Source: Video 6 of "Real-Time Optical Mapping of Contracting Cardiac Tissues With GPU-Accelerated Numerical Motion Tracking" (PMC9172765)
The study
The authors test five open-source motion-tracking algorithms, run on a graphics processor, on fluorescence videos of hearts and heart cell cultures filmed without drugs that block contraction. Tracking is used to warp each frame back onto a reference frame, so that fluorescence can be measured at the same piece of tissue.

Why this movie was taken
It is an example of high-resolution cell culture data. It shows a monolayer of cardiomyocytes derived from human induced pluripotent stem cells, expressing the genetically encoded calcium indicator GCaMP-X (greyscale, brighter when calcium rises). Recordings were made at 40 frames per second, 800 × 800 pixels, field of view 0.74 mm. Two panels side by side show the same field; they are unlabelled, probably the original recording (left) and the motion-compensated version (right), but this is not stated. The first and last frames look different, so the file may join more than one field or recording. No clock or scale bar is visible in the frames provided; playback speed is not stated.

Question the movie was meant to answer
How do fluorescence and tissue position change over time, and do the two panels differ?

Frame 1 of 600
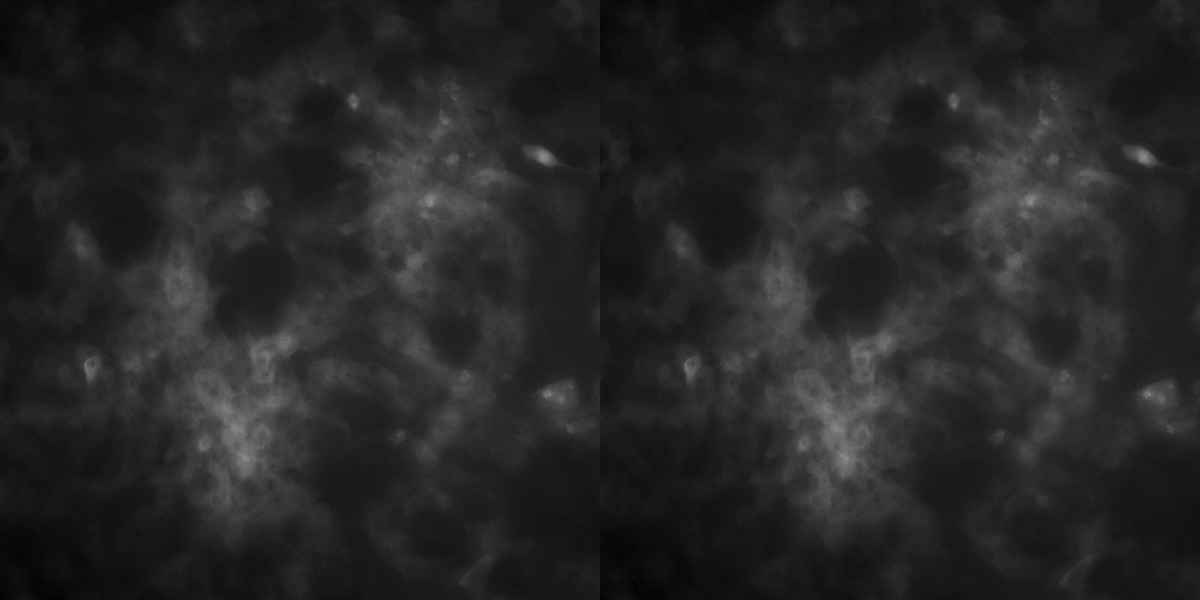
The system is a sheet of human iPSC-derived cardiomyocytes, which typically beat spontaneously and are coupled electrically through gap junctions. In such cells an action potential opens L-type calcium channels, and the entering calcium triggers further release from the sarcoplasmic reticulum through ryanodine receptors. Calcium binding to troponin C then lets the myofilaments shorten, and SERCA and the sodium-calcium exchanger clear the calcium so the cells relax. GCaMP-X reports the calcium part of this cycle. With no contraction blocker present, each beat should also drag the tissue sideways, so a fixed point samples different cells over time; the experiment asks whether tracking can separate that movement from true calcium change.

The culture is probably at or near diastolic rest here, since the signal is low across most of the sheet, though one frame cannot establish the phase. Reporter signal is uneven: two patches of cells are brighter, a few isolated cells are brightest, and rounded areas are nearly dark. These differences probably reflect indicator expression and cell thickness as much as calcium; the dark areas could be non-expressing cells or gaps. Several cells show a bright rim around a darker centre, consistent with cytosolic indicator largely excluded from the nucleus. The two panels match closely, as expected if this is near the reference position.

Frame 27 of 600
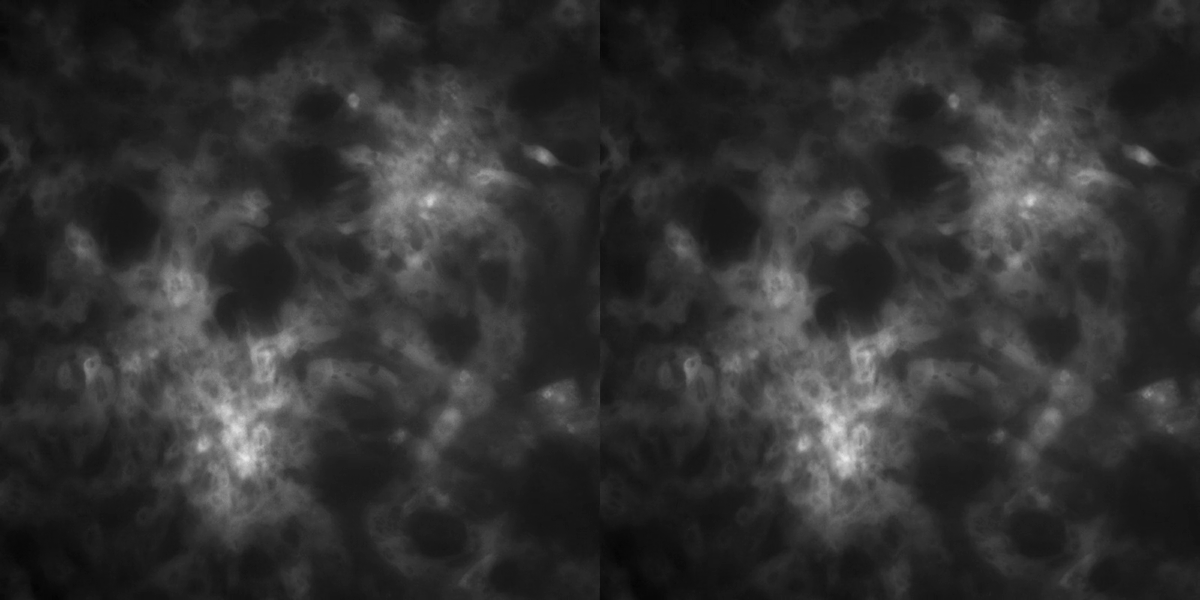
The coupled sheet goes through most of one calcium transient, and because the signal is already climbing at frame 2, it began at the foot of the upstroke. Both reporter-rich patches and the dimmer tissue between them have brightened by frame 5, crest around frames 13–16 and are fading by frame 27, still above the start. An action potential spreading through gap junctions probably triggered this shared release: at the 9–11 cm/s measured in other iPSC-cardiomyocyte monolayers (PMC7844414) it would cross 0.74 mm in less than one camera frame. If frames play one-to-one at 40 per second, the rise took about 0.35 s. The slower fall fits calcium removal by SERCA and the sodium-calcium exchanger, blurred by GCaMP-X kinetics.

The isolated spindle-shaped cell barely changes beyond the glow of its surroundings, so it may be uncoupled or unhealthy. The rounded areas stay dark, as expected of gaps or non-expressing cells. The tissue shortens only slightly: in the left panel the lower patch's outer margin is drawn less than a micrometre toward the patch by frame 10 and is back by 27, while the right panel holds it still. Both panels show the same transient, so it is not mainly a motion artefact.

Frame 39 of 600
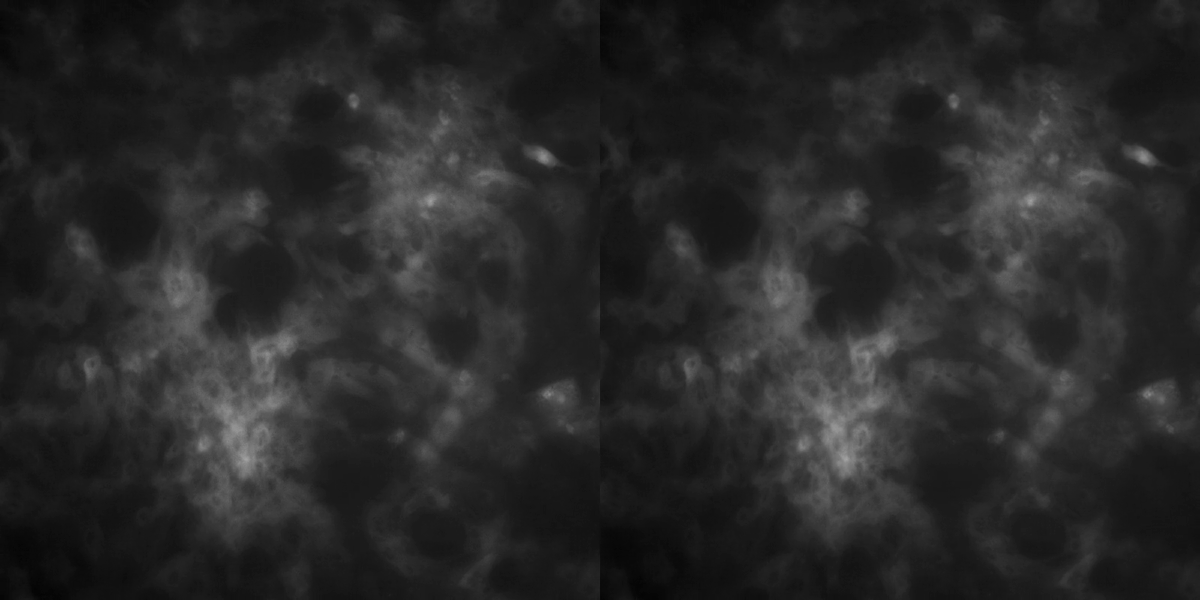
The cardiomyocytes are in the late, clearing phase of the same beat: cytosolic calcium keeps falling across the whole sheet, and no second release interrupts it. GCaMP-X signal drops step by step in both reporter-rich patches and in the dimmer tissue between them, with no obvious order, so coupled cells released together also recover together. SERCA is probably refilling the sarcoplasmic reticulum while the sodium-calcium exchanger exports the rest, letting calcium leave troponin C and the myofilaments relax. If playback is one-to-one, this stretch lasts 0.3 s and the transient is still finishing near 1 s. iPSC-derived cardiomyocytes often clear calcium slowly because their reticulum is immature, though indicator off-kinetics may also lengthen the tail.

The spindle-shaped cell holds its brightness as its neighbours fade, strengthening the view that it does not share the beat. Cell outlines barely shift and both panels fade alike, so the dimming mainly reflects calcium rather than movement.

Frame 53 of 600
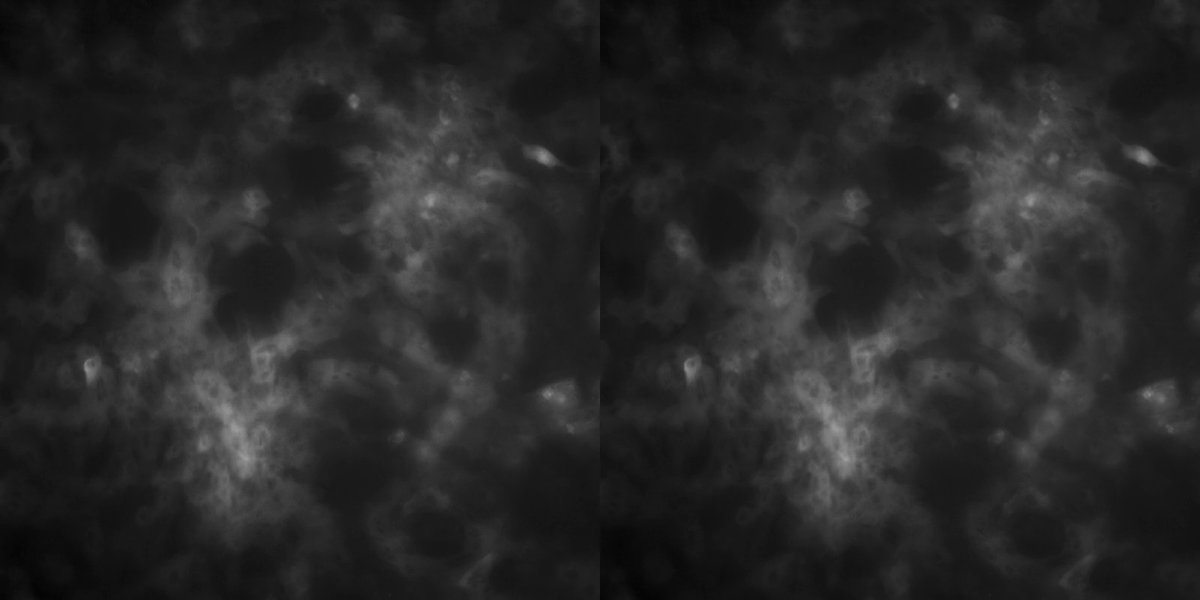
The cardiomyocytes finish recovering and then begin a second beat. Calcium keeps falling through frame 51, so SERCA and the sodium-calcium exchanger have had time to bring it near diastolic level. At frame 52 the GCaMP-X signal turns upward, and by 53 it has covered about a quarter of the rise seen in the first beat, in both reporter-rich patches and the tissue between them. The switch from clearance to release is thus abrupt, within about 25 ms if playback is one-to-one, as ryanodine receptors open together; the climb itself is only starting. No wavefront is resolved, as expected if gap junctions spread the action potential faster than this sampling. The foot of this beat comes about 51 frames after the first, roughly 1.3 s, whether spontaneous or paced.

The rise is not uniform: a small cell at the sheet's edge already reaches more than half of its height, so some cells release calcium faster than others. Several cells show sharper rims around darker centres, probably because the indicator is sparse in their nuclei and rim contrast grows as the cytoplasm brightens. The spindle-shaped cell again hardly follows. Outlines have barely moved and the panels agree, plausibly because shortening lags calcium release.

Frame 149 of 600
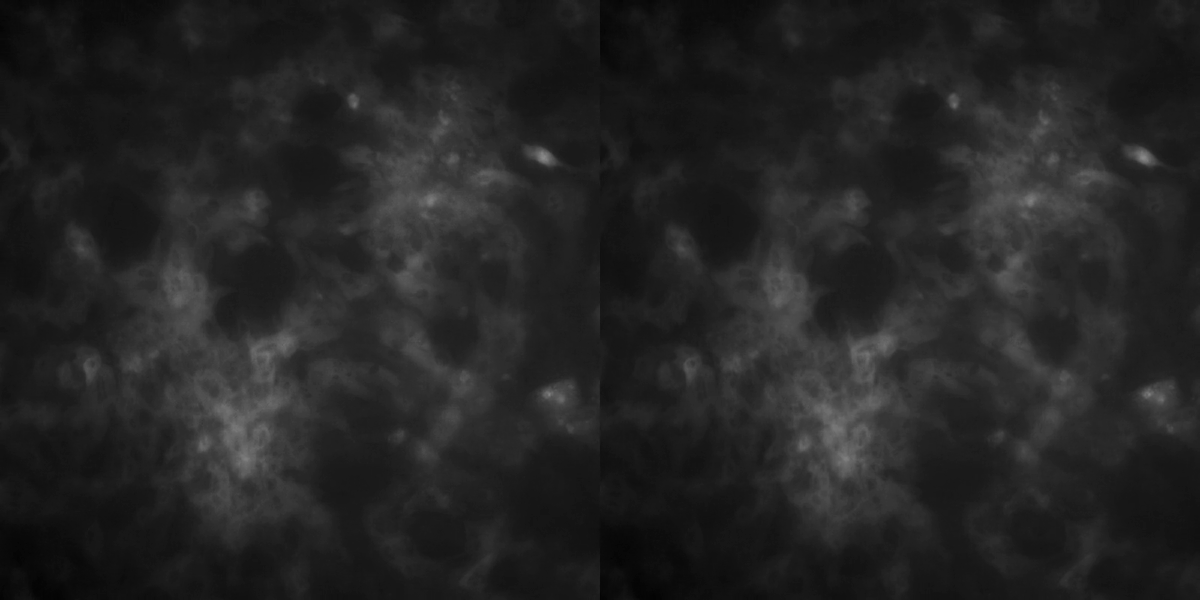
The coupled cardiomyocytes carry the second beat through its crest, clear it, fire a third and have nearly recovered from it. GCaMP-X signal crests near frame 66, falls to a low at 102, turns upward at 103, crests near 117 and fades stepwise through 149. The two onsets lie 51 frames apart, as did the first two, so the rhythm is regular at about 1.3 s per beat if playback is one-to-one, though these frames cannot separate pacemaking from pacing.

The cells do not all follow the same time course. On the upstroke a streak of cells in the lower reporter-rich patch and the small cell at the sheet's edge stand out, with sharp rims; late in decay the signal is more even. Some cells probably release and clear calcium faster. The spindle-shaped cell still hardly follows.

The lower patch again shortens slightly with each beat: in the left panel its outer margin moves less than a micrometre inward around frames 57–75 and 110–125, then back slightly past its starting place. The right panel removes most of this. The panels show matching transients, so calcium rather than movement dominates.

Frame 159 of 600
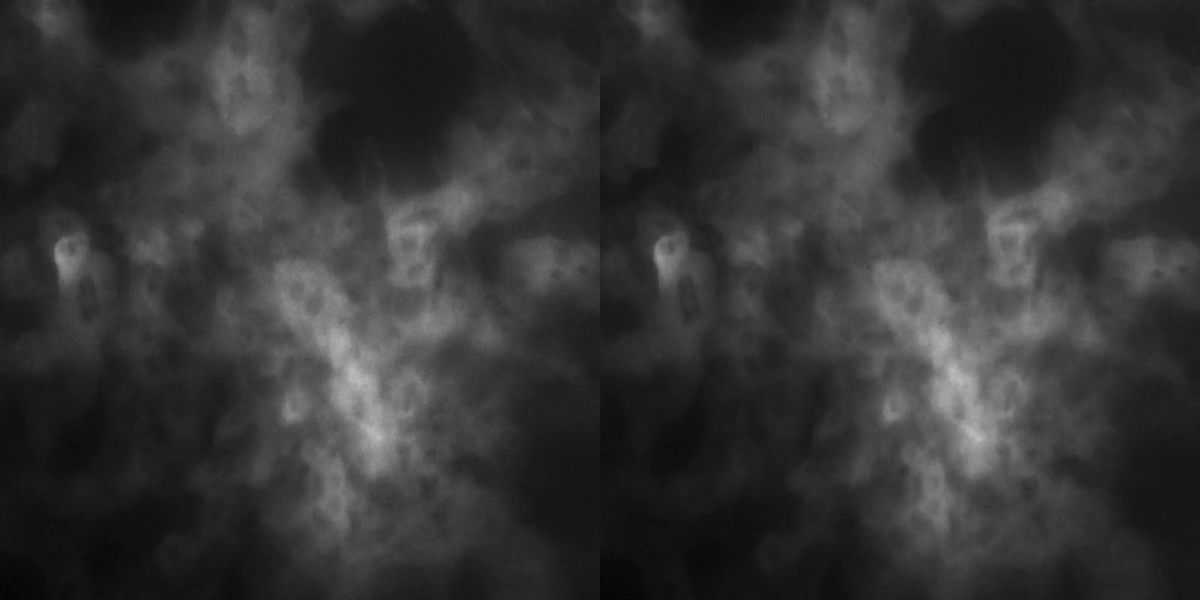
The cardiomyocytes of the lower reporter-rich patch finish clearing one beat and start another, now seen twofold enlarged after a cut; the same rounded gap and rectangular cell identify them, so the apparent jump is not tissue movement. GCaMP-X signal drifts down to a minimum at frame 155, has turned upward at 156, has clearly risen by 157 and is strong but still climbing at 159. If playback is one-to-one, this first stretch of the rise takes about 0.1 s, consistent with calcium-triggered release outpacing SERCA and sodium-calcium exchange. The cut could restart or skip time, so this onset should not extend the beat count.

The streak of cells and the ring-like cell near the sheet's edge again brighten most, which supports a repeatable difference between cells, probably in release, indicator level or thickness. Several cells show bright cytoplasm around dark, nucleus-sized centres, fitting an indicator that is sparse in the nucleus; GCaMP-X was designed to avoid nuclear accumulation (PMC5904127). Most outlines barely shift, but in the left panel the patch's outer margin has already moved about half a micrometre toward the streak, probably the first shortening, while the right panel holds it still.

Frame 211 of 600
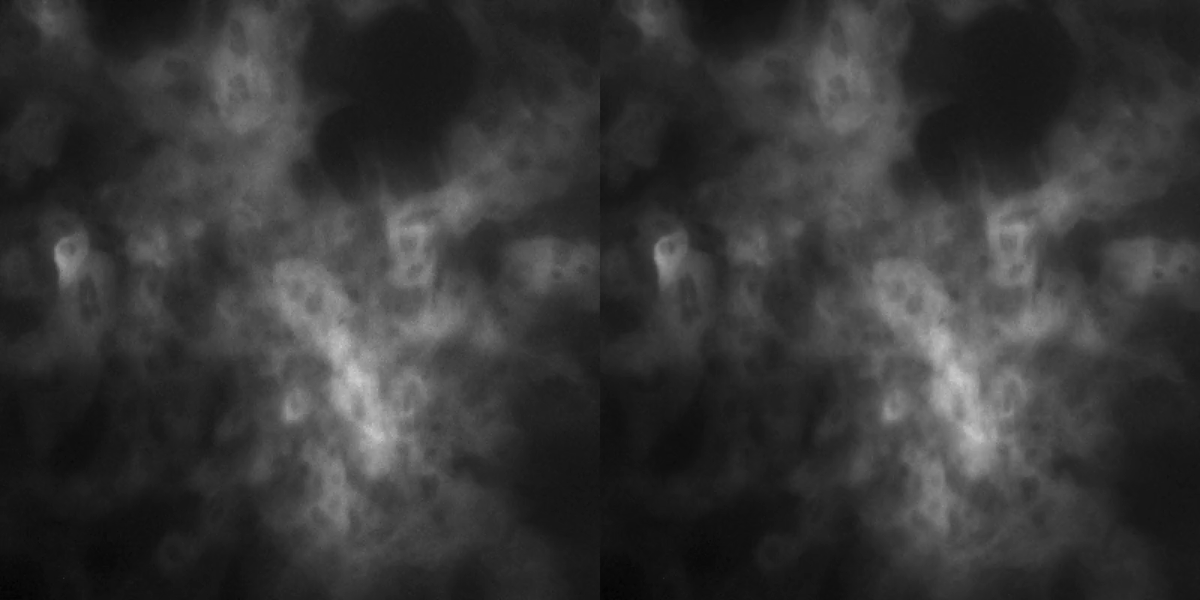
The cardiomyocytes complete the beat begun just before 159 and start the next, so the rhythm persists after the cut. GCaMP-X signal crests near 171, falls through 185, 194 and 202 to a minimum near 206, and by 211 is close to the upstroke level at 159. That puts the beats about 51 frames apart, or 1.3 s if playback is one-to-one, and suggests consistent refilling of the sarcoplasmic reticulum between beats.

Neighbouring cells keep different time courses. The ring-like edge cell is already strong at 159 but has faded by 185, and the streak dominates on the upstroke yet blends in by 194, whereas a small cell beside it stays relatively bright at 202. Because these ratios change with phase, indicator level or thickness alone, suggested earlier, cannot explain them; faster release and SERCA uptake, or different buffering, probably contribute.

The patch also contracts, gently. In the left panel its outer margin is pulled about 1.5 µm toward the streak by 164–176, is nearly back by 182 and passes its resting place by half a micrometre at 188. The right panel holds it still, as motion compensation should. The cells thus shorten during release and relax while calcium is still falling.

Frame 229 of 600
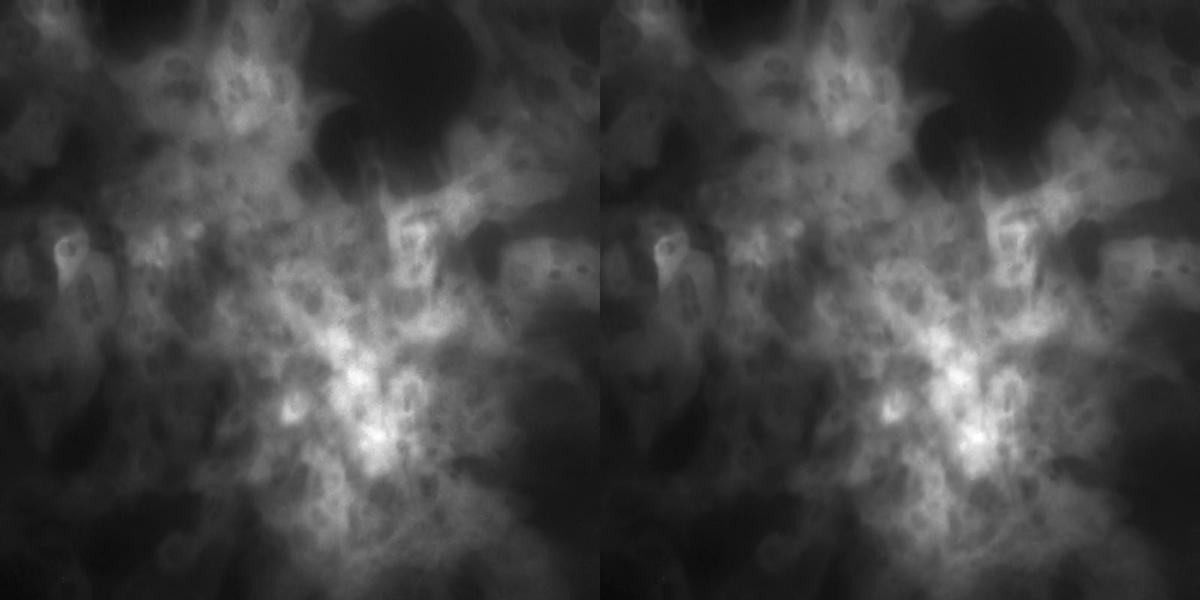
The cardiomyocytes carry the new beat through its calcium peak and begin to recover. GCaMP-X signal climbs from 211 through 217, is highest around 220–224 and falls by 226–229. If playback is one-to-one, the crest comes about 0.4 s after onset, much as in the previous beat, so release appears reproducible. The rounded crest probably marks where SERCA and sodium-calcium exchange overtake waning release, smoothed by indicator kinetics; near-white display levels may flatten it in the streak.

The timing differences recur: the ring-like edge cell is prominent by 211–214 and weaker by 229, the streak dominates through the crest and then dims, and the small cell beside it stays relatively bright. Repetition favours stable differences in calcium handling or buffering over random variation, though sheet-wide synchrony implies a shared trigger.

The mechanical response repeats too. In the left panel the patch's outer margin is already about 1 µm toward the streak at 211, reaches about 1.5 µm by 223 and is still held near there at 229; most other tissue moves only a fraction of a micrometre. The right panel cancels this, so even this weak contraction gives tracking something to correct.

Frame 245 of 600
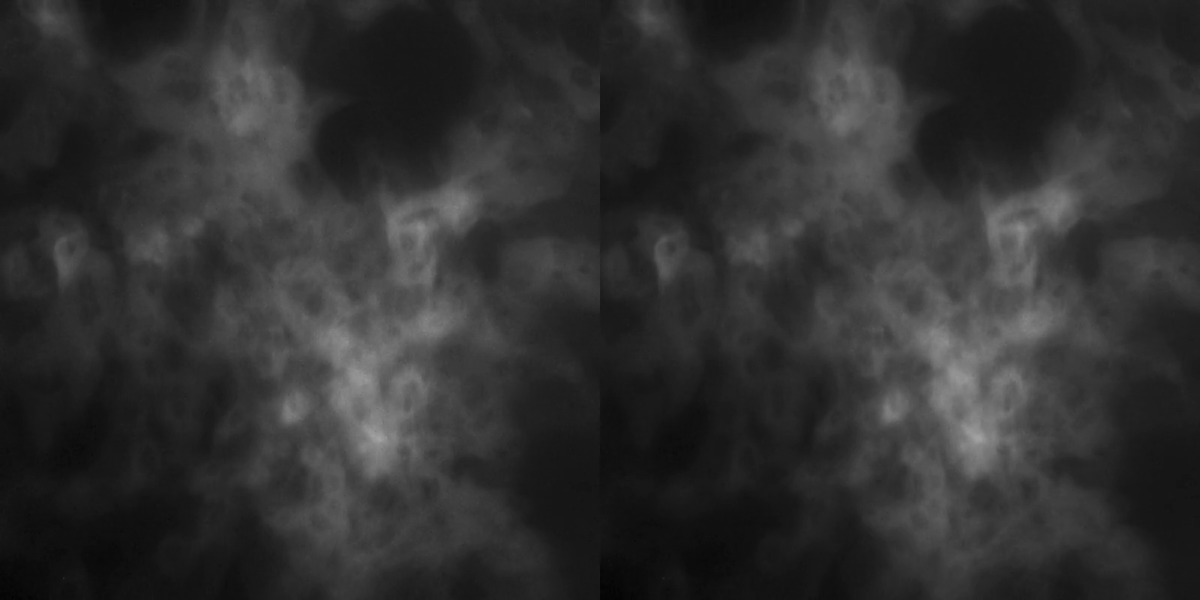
The cardiomyocytes are now clearing calcium from the second full beat since the cut, with no further release: GCaMP-X signal falls at every step from 229 to 245. The drop is steeper up to about 240 and gentler afterwards, as expected if SERCA and sodium-calcium exchange slow as cytosolic calcium runs down, though indicator unbinding also shapes this tail. If playback is one-to-one, the stretch lasts 0.4 s and reaches a decay level like that about 23 frames after the previous crest, so clearance also repeats from beat to beat.

Recovery again differs between neighbours. The streak loses much of its lead, and the broad cell with paired dark spots fades almost into its surroundings, while the adjacent rectangular cell and the small cell beside the streak keep more signal. Slower removal, stronger buffering or more calcium-independent fluorescence could explain this persistence. The dark, probably nuclear spots lose contrast as the cytoplasm around them dims.

The cells relax in the same interval: the patch's outer margin, drawn toward the streak at 229 in the left panel, has moved outward by 245 to slightly beyond rest. The right panel shows no such step, and both panels fade alike.

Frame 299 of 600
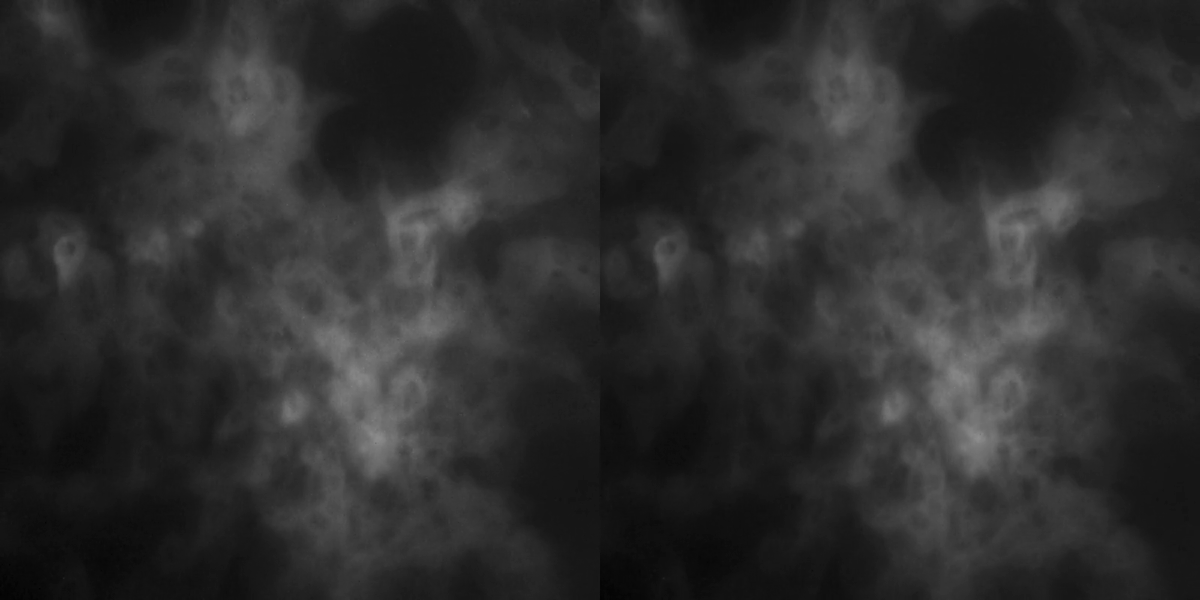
The cardiomyocytes complete another full beat, and the rhythm is strikingly steady. Calcium reaches its minimum at frame 257, upstroke is well under way at 263, GCaMP-X signal crests near 273 and falls through 281, 290 and 299. This onset follows the previous one by 51 frames, as that one followed the one before (1.3 s if playback is one-to-one). The crests stay within about 1% of each other, suggesting that sarcoplasmic reticulum refilling balances release, with little bleaching.

Neighbours differ in onset as well as recovery. The streak and the broad cell with paired dark spots are already prominent at 263 but fade early. The small cell beside the streak and the ring-shaped cell on its other side have risen less by 263, yet stand out at 281 and 290. This makes calcium-independent fluorescence an incomplete explanation for the small cell's persistence; its transient rises later and outlasts its neighbours', probably through slower release or stronger buffering.

The patch contracts as before: in the left panel its outer margin is about 1 µm toward the streak at 263, 1.5 µm at 273, and half a micrometre past rest in the outward direction at 290, while the right panel stays still.

